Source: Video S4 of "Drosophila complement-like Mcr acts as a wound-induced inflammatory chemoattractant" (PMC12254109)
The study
The authors wound the wing epithelium of living Drosophila pupae with a laser, film the macrophages, and test what Mcr (macroglobulin complement-related, a complement-like protein) made by the epithelium does in their response. Mcr is lowered by RNAi driven by engrailed-Gal4, in the posterior compartment of the wing only.

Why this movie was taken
The wound is made across the antero-posterior boundary, so its edge belongs to both compartments. Left panel: both compartments wild type. Right panel: Mcr knockdown (KD) in the posterior compartment, anterior wild type. Macrophages are magenta spots; the posterior compartment is light magenta (lower left in each panel), the anterior is green only. The green outlines are probably E-cadherin-GFP at cell borders (in the strain list, not stated for this movie). Confocal, pupal wing 18 h after puparium formation; one frame every 30 s, clock 00:00 to 25:00 (min:s), imaging begun within 1 min of wounding. Scale bar 50 µm.

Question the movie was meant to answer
How do macrophages on each side of the boundary move relative to the wound over time, and does this differ between the two panels?

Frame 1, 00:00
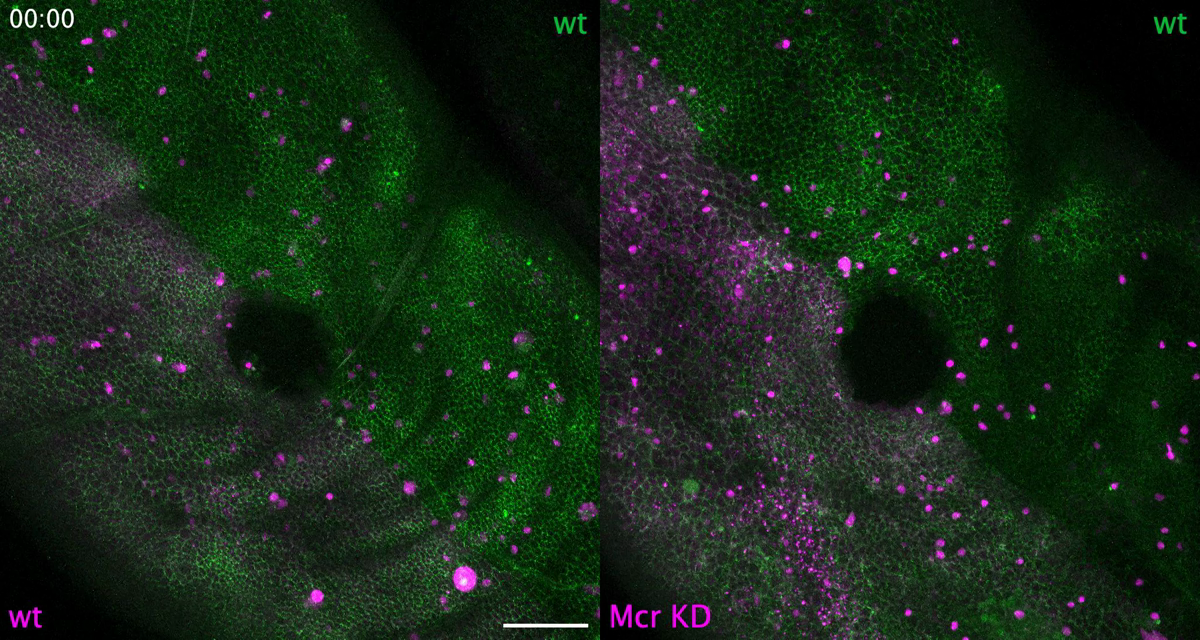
The pupal wing at this stage is a thin sac of epithelium held together by junctions, probably outlined here by E-cadherin-GFP, with macrophages (hemocytes) in the hemolymph space beneath. In other work on fly wounds, a calcium flash in the epithelium switches on hydrogen peroxide production, which draws the first inflammatory cells within minutes [PMC3629559]. Mcr is complement-like, but in flies it has also been described as a transmembrane core part of septate junctions [PMC9553006]. Because engrailed-Gal4 lowers it only in the posterior compartment, one wound has an Mcr-depleted edge and a normal edge, so the anterior side serves as an internal control for whether local Mcr shapes recruitment.

Within a minute of ablation, the epithelium has lost a patch straddling the boundary, about 60 by 45 µm in the wild-type wing and a larger 65 by 55 µm in the knockdown wing. Most macrophages appear as spots only about 4 µm wide, probably nuclei, so their round shape says nothing about whether the cells are spread or polarized. They are scattered through both compartments, and each wing already has a handful near its anterior margin, so later counts there need not reflect migration. The knockdown compartment also contains many still smaller puncta, possibly cell debris or reporter aggregates, which should not be counted as recruited cells.

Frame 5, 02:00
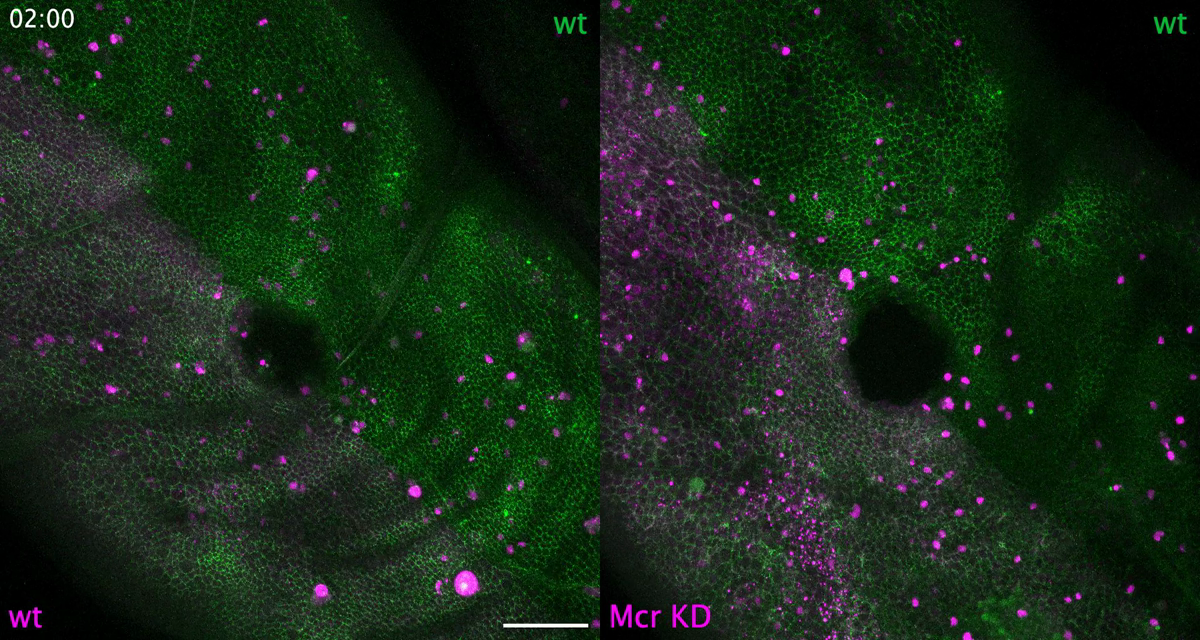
The wounded epithelium contracts strongly before macrophages gather. In the wild-type wing the gap loses nearly half its area, while the wound beside the Mcr-depleted edge loses only about 15%. Part of the wild-type change could reflect focus or tilt, and a single pair of wounds cannot tie the difference to Mcr. In other fly epithelia, early closure comes from actomyosin contraction in cells at and behind the margin, which is probably the force here.

In the wild-type wing, most macrophages within about 60 µm of the wound centre already shift inward on both sides. One at the posterior corner moves some 12 µm, keeping pace with the contracting margin. The tissue carries part of this movement, so active crawling is likely but cannot be cleanly separated, and cells farther out show no common direction. In the knockdown wing, those anterior to the wound shift toward it largely together and without rearranging, so the tissue is probably carrying them. After two minutes the nearest wild-type macrophages may already be responding, but no compartment difference in migration can yet be read.

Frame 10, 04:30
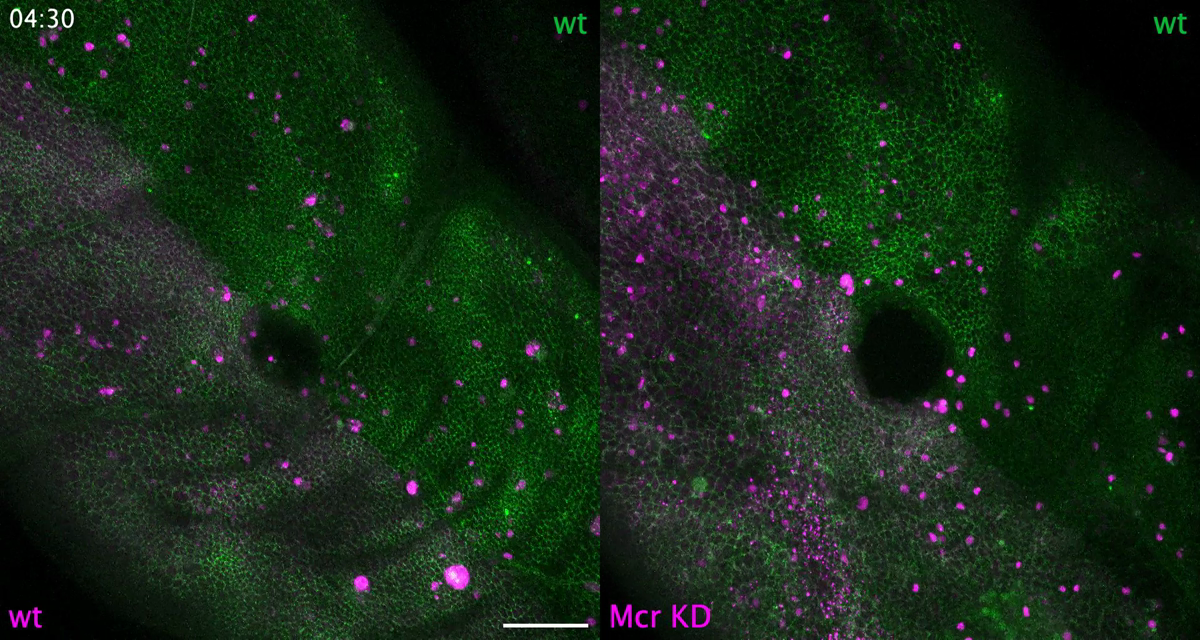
In the wild-type wing macrophages near the wound are migrating on both sides of the boundary. Individual anterior and posterior cells crawl about 8 to 14 µm toward the wound in this interval, more than the surrounding epithelium shifts. They move at roughly 3 to 6 µm/min, which tissue drift does not explain and which suggests these cells are steered by damage cues. Beyond about 80 µm from the wound centre there is no common direction, and a large round cell travels sideways, so not all movement is recruitment.

In the knockdown wing the response is slower. Much of the inward shift is the epithelium itself being drawn in. Beyond that, a few cells under the Mcr-depleted epithelium move 5 to 8 µm wound-ward, another at that margin holds its place, and anterior cells gain less than about 6 µm. Because the anterior side is also quiet, this is not a compartment-specific effect. Both wounds keep contracting, the wild-type gap losing a further 40% of its area and the knockdown gap about 20%, although the fastest wild-type phase is over.

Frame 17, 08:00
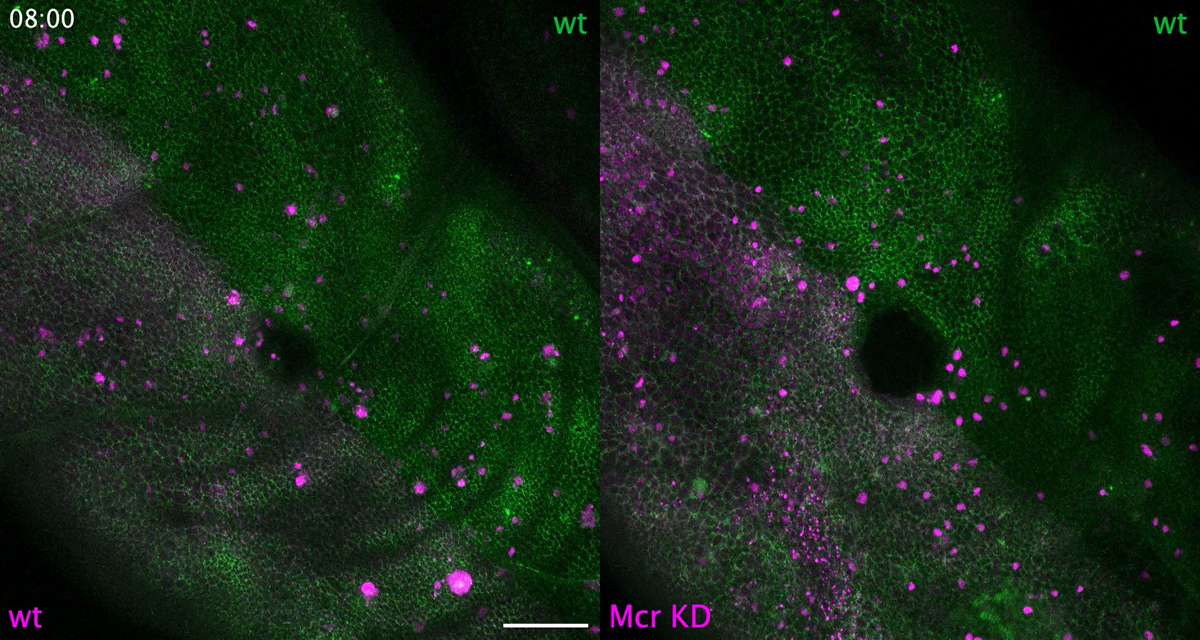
Recruitment is under way, strongest for wild-type posterior macrophages near the wound, most of which draw closer. One crawls about 15 µm and comes to rest beside the margin, where a few others are now loosely grouped. A more distant anterior cell stays nearly still until about 06:00, then migrates roughly 15 µm on a slanting path that brings it closer. Another anterior cell drifts away, and one moves mostly sideways, so cells probably begin to respond at different times and not all are steered by damage cues.

In the knockdown wing, macrophages on both sides now creep in. Several anterior cells advance 6 to 8 µm beyond the movement of the tissue, and a similar number beneath the Mcr-depleted epithelium, on the flank nearer the compartment boundary, do the same; one of these reaches the boundary itself. On the other posterior flank, where puncta are dense, macrophages hardly change their distance even within tens of micrometres of the wound. Any posterior deficit is therefore patchy, not a standstill.

The knockdown wound has narrowed to about 50 by 43 µm, so its epithelium can contract, though it remains wider than the wild-type gap.

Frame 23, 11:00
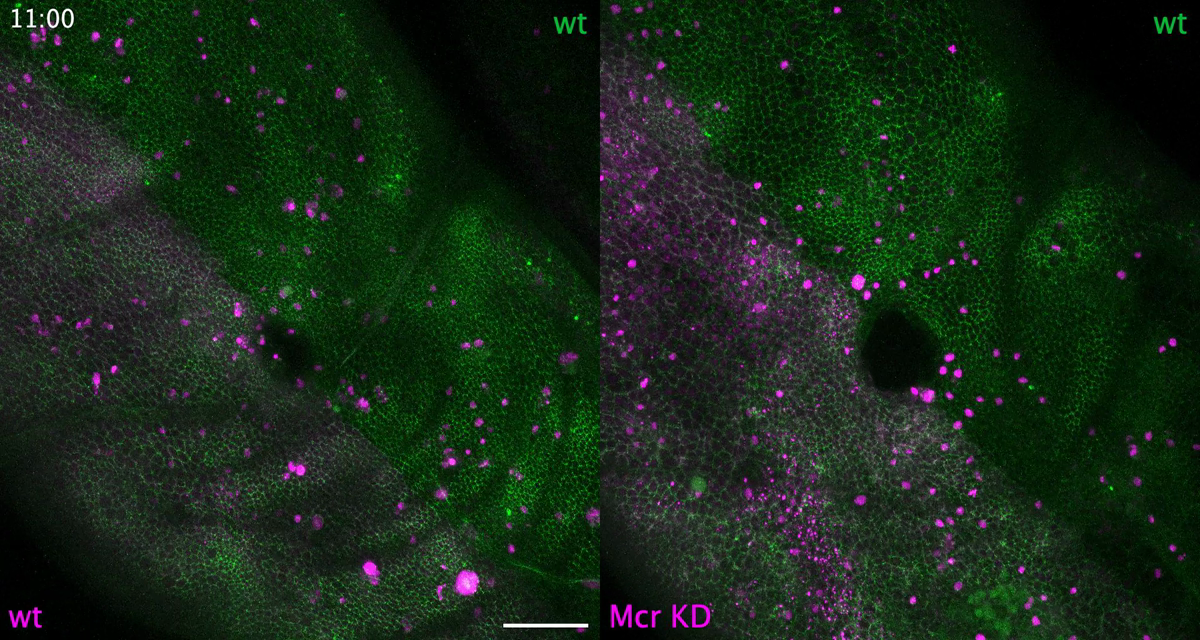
Recruitment continues as slow accumulation at the margin rather than a wave, with macrophages still making individual choices. In the wild-type wing, the loose group on the posterior side holds together, and one of its cells closes in by about 7 µm, as if it is now searching or being retained locally. Cells within about 80 µm of the wound centre still gain ground on average, though more slowly than at first. Farther out, one cell near the boundary crawls roughly 12 µm toward the wound while its neighbour moves a similar distance away, and a posterior pair wanders without net progress. The cues that guide near cells are probably too weak to steer these.

In the knockdown wing, anterior macrophages near the margin inch about 5 µm closer, and one farther back comes 10 µm nearer. At the posterior corner of the gap a small cell and a large lobed one stay together on the rim, beside the compartment boundary. Most cells beneath the Mcr-depleted epithelium shuffle by a few micrometres with little net approach, one moving some 8 µm away, and the rest of that edge stays nearly bare. Their small movements resemble those on the anterior side, so this is weak direction rather than paralysis.

Both gaps shrink only slightly, and the knockdown wound remains larger.

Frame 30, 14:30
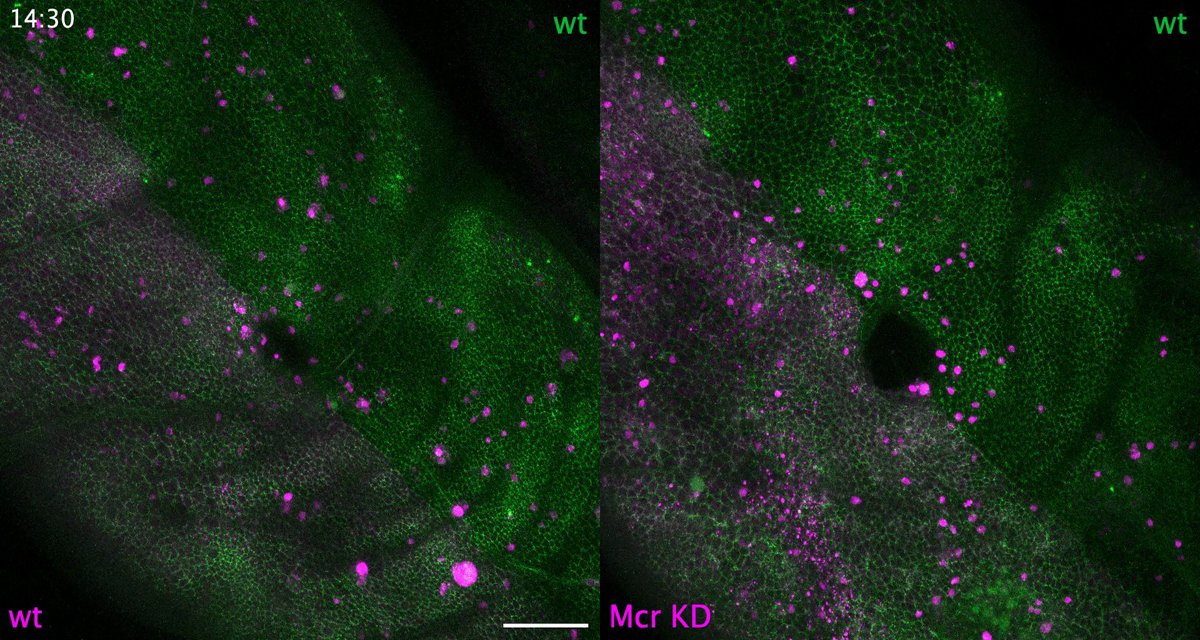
Macrophages in the knockdown wing now respond most clearly on the anterior side. Three anterior cells that began the interval 55 to 85 µm from the wound centre crawl 12 to 15 µm toward it, and a fourth about 10 µm, far more than the edge moves. Beneath the Mcr-depleted epithelium the behaviour splits: a few cells near the boundary gain 5 to 7 µm, and one joins the group at the boundary, but most of those beyond about 120 µm from the wound centre move away, by some 6 µm on average. They are therefore motile without being drawn in. The posterior margin away from the boundary stays sparse. This fits a local need for Mcr in guidance, but few cells are involved, and the distance from the wound matters too.

In the wild-type wing, macrophages explore locally rather than stream to the damage. The posterior group stays at the margin, and one posterior cell comes about 14 µm nearer, while nearby anterior cells make no common advance. Farther out, responses conflict, and a posterior macrophage retreats roughly 15 µm. Reversals suggest weak guidance at that distance, perhaps with cells differing in readiness or engaging other debris.

The knockdown gap shrinks slightly, to about 40–45 µm, still larger than the wild-type gap.

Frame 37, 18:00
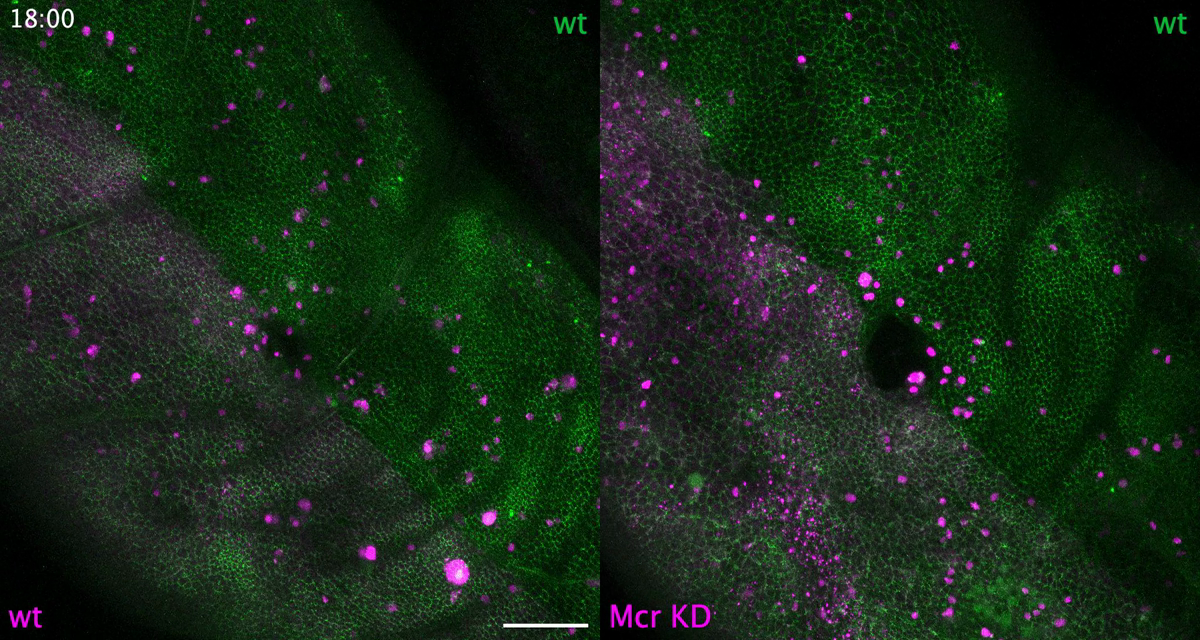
Macrophages reach the open gap of the knockdown wing in this interval. The small and the large lobed cell that had sat on the posterior corner, beside the compartment boundary, slip past the rim and lie within the gap by about 17:00. On the anterior side two cells crawl about 15 µm, one of them onto the rim, and most of those near the wound gain more than the edge moves, so they are being recruited rather than carried. Beneath the Mcr-depleted epithelium a few cells near the boundary come 5 to 10 µm closer, but others stay or drift off, and the margin away from the boundary stays almost bare. The anterior arrivals sharpen the asymmetry, although the pair in the gap began where both compartments meet and cannot be credited to either side alone.

Macrophages in the wild-type wing exchange between exploration and the wound instead of building a stable ring. On the posterior side, a few cells keep their place at the margin, but one leaves the group and crawls roughly 10 µm away along the compartment boundary, so arrival does not guarantee retention. Another posterior cell retreats some 10 µm, and an anterior macrophage stays put until about 16:00, then moves roughly 7 µm closer. A large round cell farther out travels about 18 µm, mostly sideways.

Both gaps close slowly, the knockdown wound to roughly 40 by 30 µm.

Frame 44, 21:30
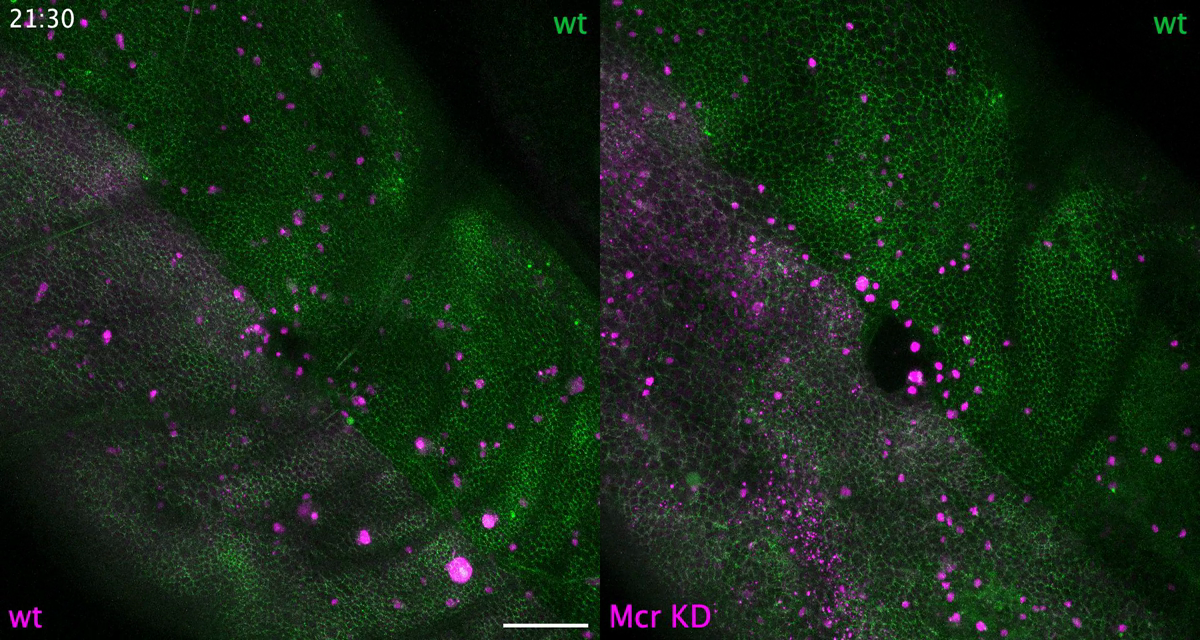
Macrophages in the wild-type wing show a mild wound-ward tendency at middle and long range. On each side several cells roughly 60 to 120 µm from the wound centre end about 5 to 12 µm closer, while a smaller number move 8 to 10 µm away. One posterior cell takes an oblique path of about 14 µm and slows after 20:30. Some directional information may reach this far, but the agreement is weaker than among the nearest cells in the first minutes after wounding, and anterior cells share it. The group at the margin holds its place.

In the knockdown wing, motility remains lopsided. One anterior macrophage advances about 9 µm and slips past the rim into the gap by about 20:00, joining the two cells already there, and others behind it close in by roughly 5 to 8 µm, although the gap hardly shrinks, so these cells are crawling on their own rather than riding the edge. Beneath the Mcr-depleted epithelium, a few cells near the boundary gain 5 to 7 µm but most end almost where they began, and the margin away from the boundary remains nearly bare. That is consistent with a local posterior defect in guidance, still from one wing of each kind.

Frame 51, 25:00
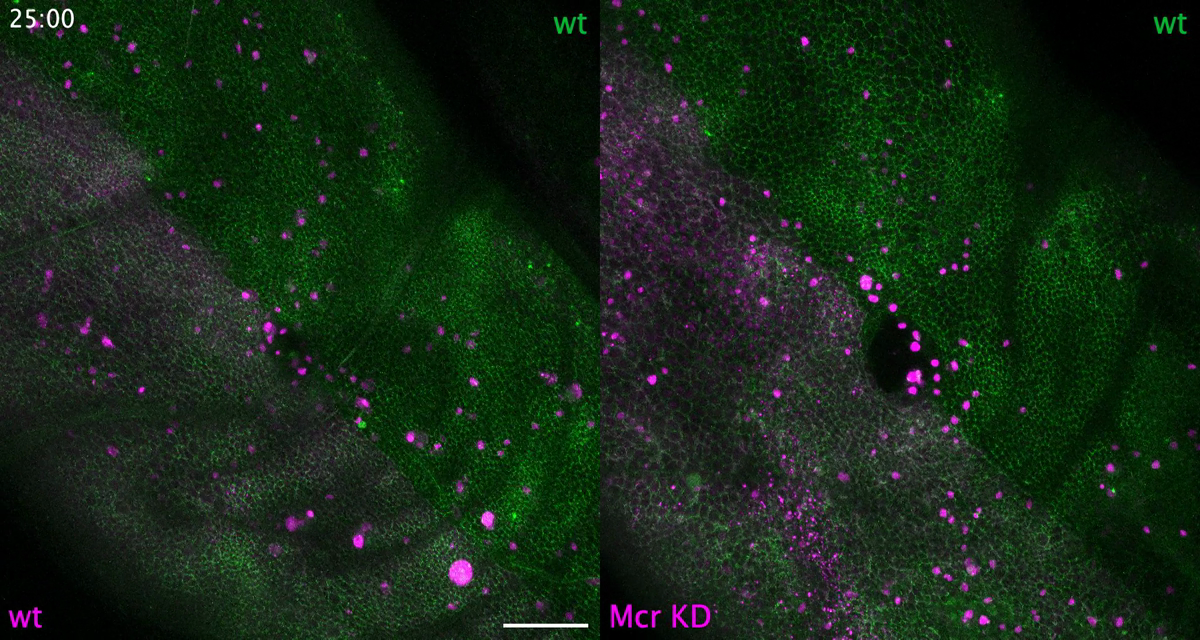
Macrophages at the wild-type wound tighten onto the closing margin while cells farther out keep exploring. The posterior group bunches against the gap, its members shifting about 5 to 9 µm, as the gap shrinks to a small remnant under 20 µm long, so crawling and closure both contribute. An anterior cell advances roughly 6 to 7 µm in small steps, but a large, dim posterior macrophage moves about 10 µm away before 23:00 and then stalls. Farther posterior cells show no sustained convergence.

In the knockdown wing, two anterior cells come 12 to 13 µm nearer, one of them reaching the gap, and about five macrophages now overlap its anterior half. Macrophages beneath the Mcr-depleted epithelium still move, but on average they make almost no approach, leaving the margin away from the boundary nearly bare at 25 minutes. This side-by-side difference fits epithelial Mcr acting locally to promote recruitment, perhaps by priming macrophages or shaping guidance cues. The larger knockdown wound and weak junctions remain alternatives, but general septate-junction loss is less likely: in a companion movie, macrophages enter wounds made in epithelium depleted of the junction proteins Neurexin-IV or Coracle.

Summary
The wounded pupal wing epithelium pulls its gap closed, while damage cues known from other fly wounds probably guide the macrophages beneath it. The knockdown wound starts larger, about 65 by 55 µm against 60 by 45 µm (00:00). The wild-type epithelium contracts fastest in the first minutes, to about 40 by 25 µm by 04:30, and leaves a remnant under 20 µm by 25:00. The wound bordered by Mcr-depleted tissue narrows more slowly at first and remains clearly open, roughly 40 by 30 µm, at 25:00.

In the wild-type wing, macrophages within about 80 µm of the wound centre approach on both sides, at roughly 1.5 µm/min until 04:30 (partly carried by tissue) and 0.7 µm/min until 11:00, then scarcely. A posterior group settles at the margin by 08:00–11:00; cells farther out pause, reverse or wander. In the knockdown wing, anterior cells start late and then approach steadily at 0.7–0.9 µm/min from 04:30 to 25:00, reaching the gap from about 20:00. Macrophages beneath the Mcr-depleted epithelium keep moving, but only those near the boundary gain ground. Distant ones drift away from 11:00, and approach nearly stops after 18:00.

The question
The movie answers it partly. In the wild-type wing the two sides behave alike, both biased toward the wound early and at close range. In the knockdown wing the sides diverge late: after 18:00 anterior cells near the wound approach about three times faster than posterior ones, and the posterior margin away from the boundary is bare at 25:00. The difference lies in direction rather than motility, since posterior knockdown cells crawl about as fast as their anterior neighbours. It fits epithelial Mcr promoting recruitment locally. However, until 18:00 posterior cells near the boundary approach almost as well as anterior ones, some reach the boundary, and the first two cells in the gap (by 17:00) come from the corner where the compartments meet. With one wing of each kind, the effect needs cell tracks from many wings, corrected for starting distance and tissue movement.

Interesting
1. Small puncta persist in the Mcr-depleted compartment from 00:00 to 25:00. If they are apoptotic debris, local macrophages may be occupied with it; reporter aggregates are equally possible. Similar puncta crowd a companion wing depleted of Neurexin-IV, where macrophages still fill the wound, so puncta alone do not explain a deficit. Confidence is low. Cleaved Dcp-1 staining, and blocking death with p35, would test their nature.

2. The knockdown wound closes more slowly, and epithelial outlines look coarser in both of that wing's compartments. In a companion movie a wound wholly within Mcr-depleted epithelium does not shrink in 25 minutes, whereas wounds in Neurexin-IV- or Coracle-depleted tissue largely close. In embryos, mutants of all three slow dorsal closure [PMC9553006]. Mcr loss may therefore weaken wound contraction, but stage, wound size, focus or tilt could also differ. Confidence is moderate for the observation and low for the cause. Size- and stage-matched wounds with myosin imaging would help.

3. At 25:00, macrophages overlap the anterior part of the knockdown gap while its posterior part stays empty, and posterior cells that do respond gather at the boundary. Mcr from anterior cells may act at short range across it, or macrophages may simply stop at the first debris they meet. Confidence is low. Tagged Mcr, membrane-tethered Mcr and longer movies could separate these.

